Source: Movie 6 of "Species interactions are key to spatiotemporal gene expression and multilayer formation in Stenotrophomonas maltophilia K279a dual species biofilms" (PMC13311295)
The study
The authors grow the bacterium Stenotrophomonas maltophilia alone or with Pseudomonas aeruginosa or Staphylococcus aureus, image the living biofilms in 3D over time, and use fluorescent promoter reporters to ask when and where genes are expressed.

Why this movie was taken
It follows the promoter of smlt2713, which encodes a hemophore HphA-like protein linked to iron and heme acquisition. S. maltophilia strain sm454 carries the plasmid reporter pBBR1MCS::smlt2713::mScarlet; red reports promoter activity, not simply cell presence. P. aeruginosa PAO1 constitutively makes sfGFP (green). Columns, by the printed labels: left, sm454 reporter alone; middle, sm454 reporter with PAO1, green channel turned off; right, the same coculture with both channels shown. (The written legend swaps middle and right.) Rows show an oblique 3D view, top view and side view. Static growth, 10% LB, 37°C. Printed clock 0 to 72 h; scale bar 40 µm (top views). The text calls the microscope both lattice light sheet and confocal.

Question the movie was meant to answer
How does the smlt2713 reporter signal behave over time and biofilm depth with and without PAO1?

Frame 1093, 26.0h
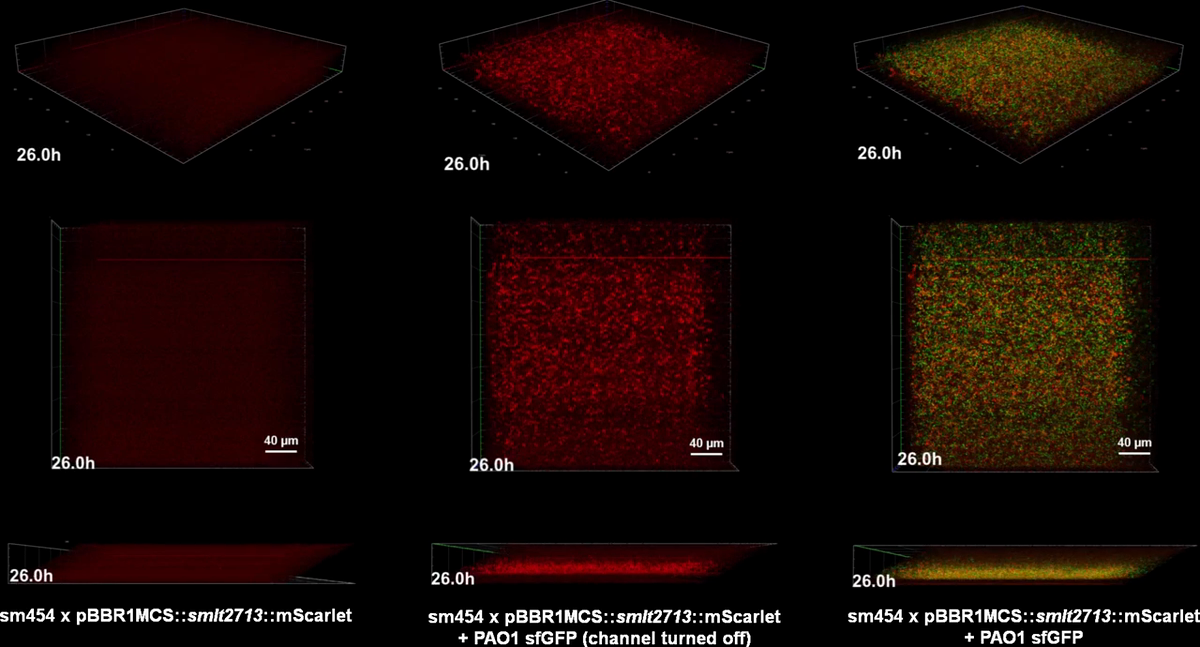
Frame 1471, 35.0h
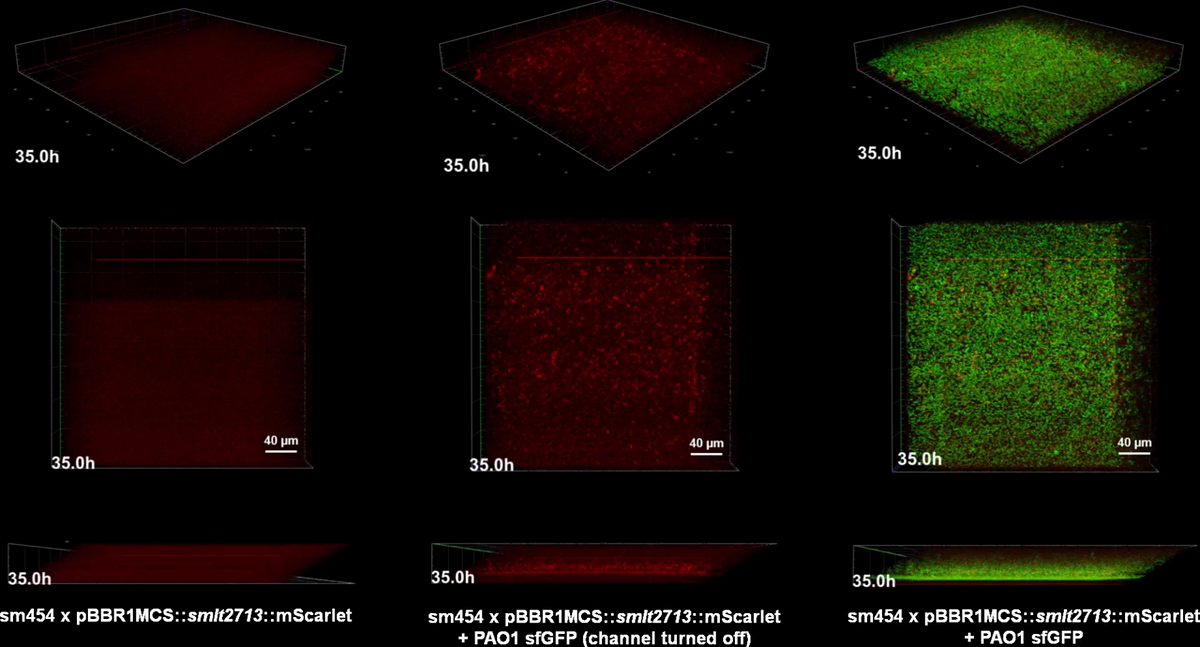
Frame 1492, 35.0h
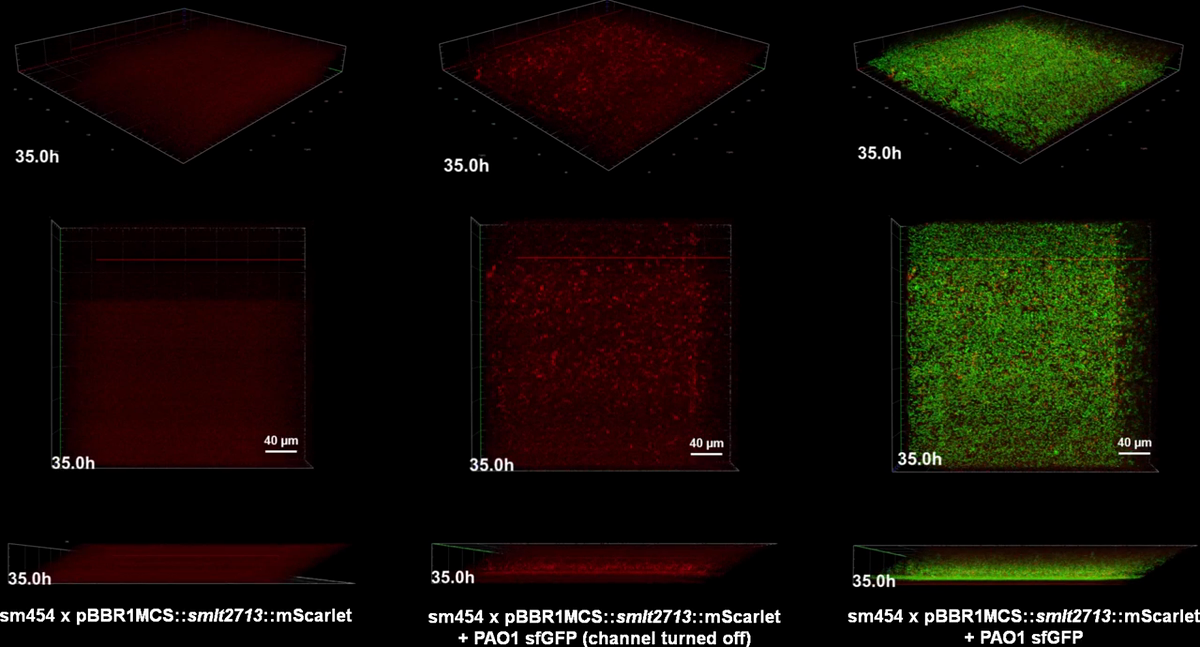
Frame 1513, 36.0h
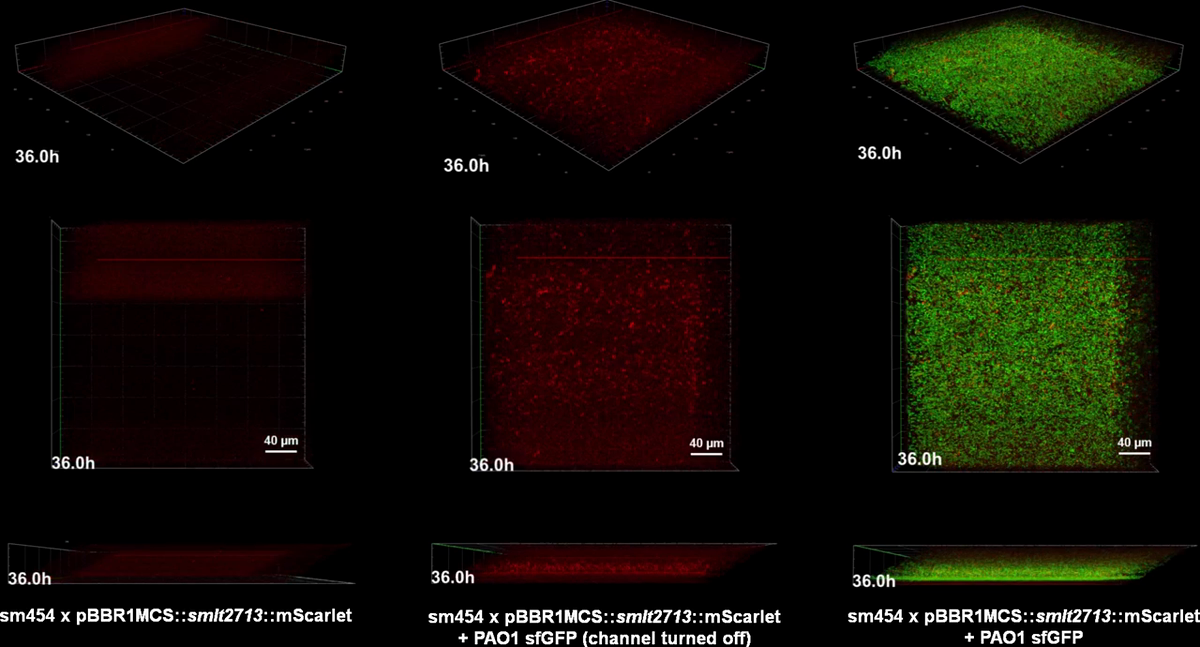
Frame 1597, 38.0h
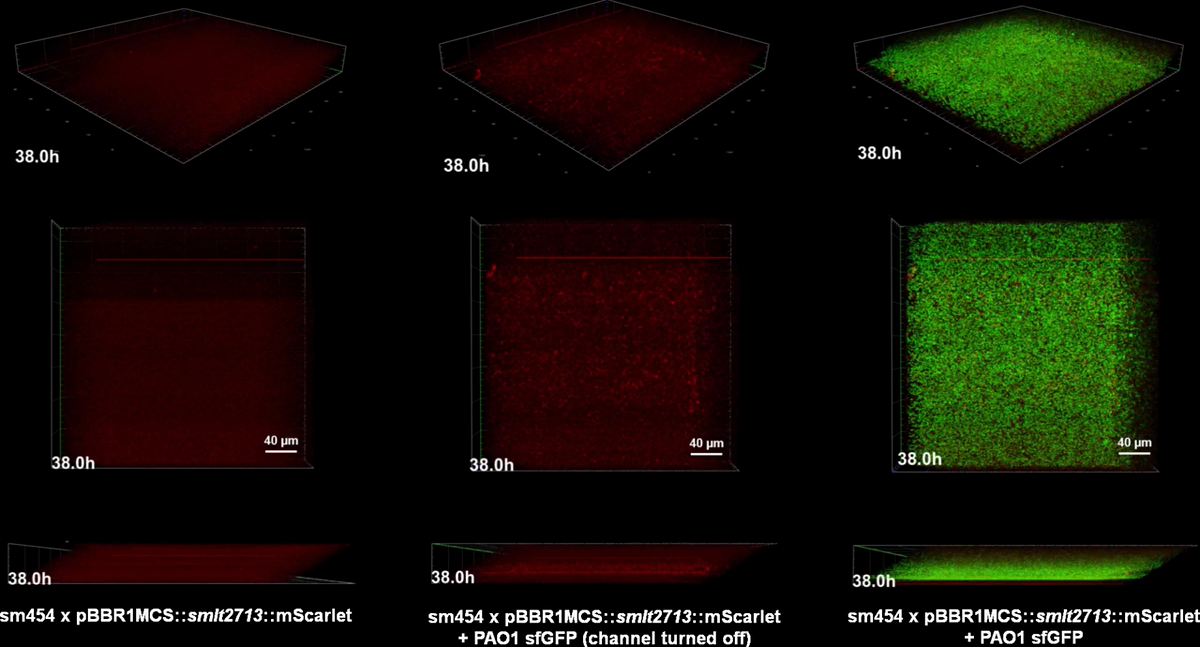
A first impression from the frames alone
The smlt2713 signal starts falling before the PAO1 surge, so it does not scale with PAO1 abundance. Seen: reporter foci peak at about 26.5-27 h and ease from 27.5 h. PAO1 sfGFP is flat or slightly lower near 28 h and only climbs from about 29.5 h, roughly doubling by 32 h. A second, faster reporter loss comes at 37-40 h, this time alongside PAO1 filling in. Known: mScarlet is generally stable, so promoter shutdown would appear late, and the true shutdown could precede 27 h. Inference: the response may end for a reason internal to S. maltophilia, such as satisfied iron or heme demand, a metabolic change or death, with PAO1 then exploiting the freed space or nutrients. Alternatively, a change in PAO1 physiology may silence the neighbour before PAO1 biomass rises. The background predicts coculture induction but not this order of events.

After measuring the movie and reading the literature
Iron-gene signal fades before neighbour's surface takeover
In one mixed biofilm, the fluorescent signal of a Stenotrophomonas iron/heme-uptake gene rose with its Pseudomonas neighbour until about 27 h, then began to fade one to two hours before Pseudomonas formed a bright, stationary sheet on the surface beneath; most of the fading overlapped that takeover, and the order was reversed in the paper's other long coculture movie, which uses a different strain and gene.

Stenotrophomonas maltophilia switches on smlt2713, a hemophore-like gene for iron and heme uptake, beside Pseudomonas aeruginosa PAO1. Does that signal begin to fall before PAO1 expands?

The limits come first. There is one field of one coculture. No replicate, S. maltophilia cell marker, viability stain or chemical measurement exists here, so no cause can be tested.

In that field the order holds. The reporter peaks near 27 h and falls by several noise SD by 28.5 h. PAO1 turns up after 28-28.5 h and doubles by 32 h. With one noise threshold for both colours, red falls first in 17 of 25 tiles, ties in 4 and follows in 4; across thresholds the first number ranges from 20 to 15. Only 16% of the loss is complete by 28.5 h, and 75% by 32 h, so most of the fade overlaps the surge. Until 27 h the reporter does follow PAO1 (r = 0.96).

Depth gives the clearest result. In 8 of 8 side-view columns the reporter band peaks at 26-27.5 h, a PAO1 sheet appears at the base at 29-29.5 h, and PAO1 at the reporter's height rises only at 31-32.5 h. The sheet's cells hold position: green texture similarity rises in 25 of 25 tiles. Settling on the glass is my inference; growth or brighter cells are not excluded. The paper's data to 20-24 h show S. maltophilia K279a holding the base.

Movie 5, with another strain and gene, reverses the order in 25 of 25 tiles: PAO1 surges near 27 h and red climbs to 31.5 h. A PAO1 surge thus does not need a failing reporter, and the order is not general. Its monoculture reporter declines from 24 h without PAO1.

I favour a turn in the ageing static culture affecting both species separately (about 40%, inferred). Cell loss (25%), internal shutdown (15%) and PAO1 action (15%) stay open. An apparent shared dip at 28 h supported a common event in the top view but nearly vanishes in the side view. Oxygen-limited fluorophore maturation is a known confound.

Fig. 10A already plots the rise and fall, saturated at about 25-32 h and without PAO1, so it cannot confirm the early decline. Fig. S8's image could not be opened. Late PAO1 dominance over K279a was known. What remains is the order and the late basal sheet, in one movie. Replicate stacks with a constitutive S. maltophilia marker would decide.

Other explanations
1. S. maltophilia cells leave the view or die from about 27 h: about 25%. For: foci number and signal fall together; red texture is little retained between half-hours (0.03-0.15), so cells move; with K279a, PAO1 reaches 93% of cells by 72 h. Against: no cell marker, so not separable from promoter loss.
2. Reader's version A, S. maltophilia shuts the promoter itself and PAO1 uses the space: about 15%. For: green at the reporter-band rows stays flat until 31-32.5 h in 8 of 8 columns. Against: PAO1 first fills the base, not the red band; Movie 5 has the surge without a prior fall. Stopping a promoter does not by itself remove a stable protein (established knowledge).
3. Reader's version B, changed PAO1 physiology silences or kills the neighbour: about 15%. For: about three quarters of the loss lies after 29 h, and at 4 SD green comes first in 9 of 25 tiles. Against: nothing measures it; Movie 5 red rises after the surge.
4. Optical or acquisition cause: about 5% for the whole fade, more for the small 27-28.5 h step, because the top-view green dips too and this column has dropouts at 12, 15.5, 35.5, 46 and 62 h. Against: the red 10th percentile is steady (40 to 37), bleaching would not follow a 12 h rise, the side view shows almost no green dip, and shading by the basal sheet cannot precede it.
Confound across all: oxygen-dependent fluorophore maturation, shown for GFP and mCherry in E. coli biofilms.

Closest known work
Nearest: PMC13311295 (source, opened): the same reporter pulse is plotted. Left as new: its order relative to PAO1 and the late basal PAO1 sheet.
PMC10714729 (Alio 2023, opened): same pair and medium; K279a/PAO1 24/76, 30/70, 7/93 at 24, 48, 72 h, so late PAO1 dominance is known. Differs: still time points, K279a ratios, PAO1 described mainly in upper layers, no smlt2713 kinetics in the passages read.
PMC6037777 (opened): GFP and mCherry stop tracking biomass in E. coli biofilms as oxygen falls; a confound.
PMC6344620 (opened): iron makes suspended P. aeruginosa attach within 15-60 min via Psl; single species, added iron, only a lead.
PMC6759196, PMC8262851 (not opened, listing): S. maltophilia kills competitors, including P. aeruginosa, by type IV secretion.
Seven searches found no paper giving this order; they match titles and abstracts only.

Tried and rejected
Bleed-through: doubled green gives no red rise. Repeated or spliced frames: each half-hour is held about 21 frames; extra jumps at 301, 601, 901 and so on look like video keyframes (inferred). Red texture stabilising from 27 h vanished after fixed-pattern subtraction and was dropped. A shared PAO1 dip as evidence for a common trigger was weakened by the side view. '23 of 25 tiles' was narrowed to 15-20 of 25 by a symmetric test. 'Does not scale with PAO1' fails before 27 h. Green texture persistence as a mark of the surge is specific in Movie 6 (25 of 25 tiles up by more than 0.1) but weaker in Movie 5 (12 of 25).

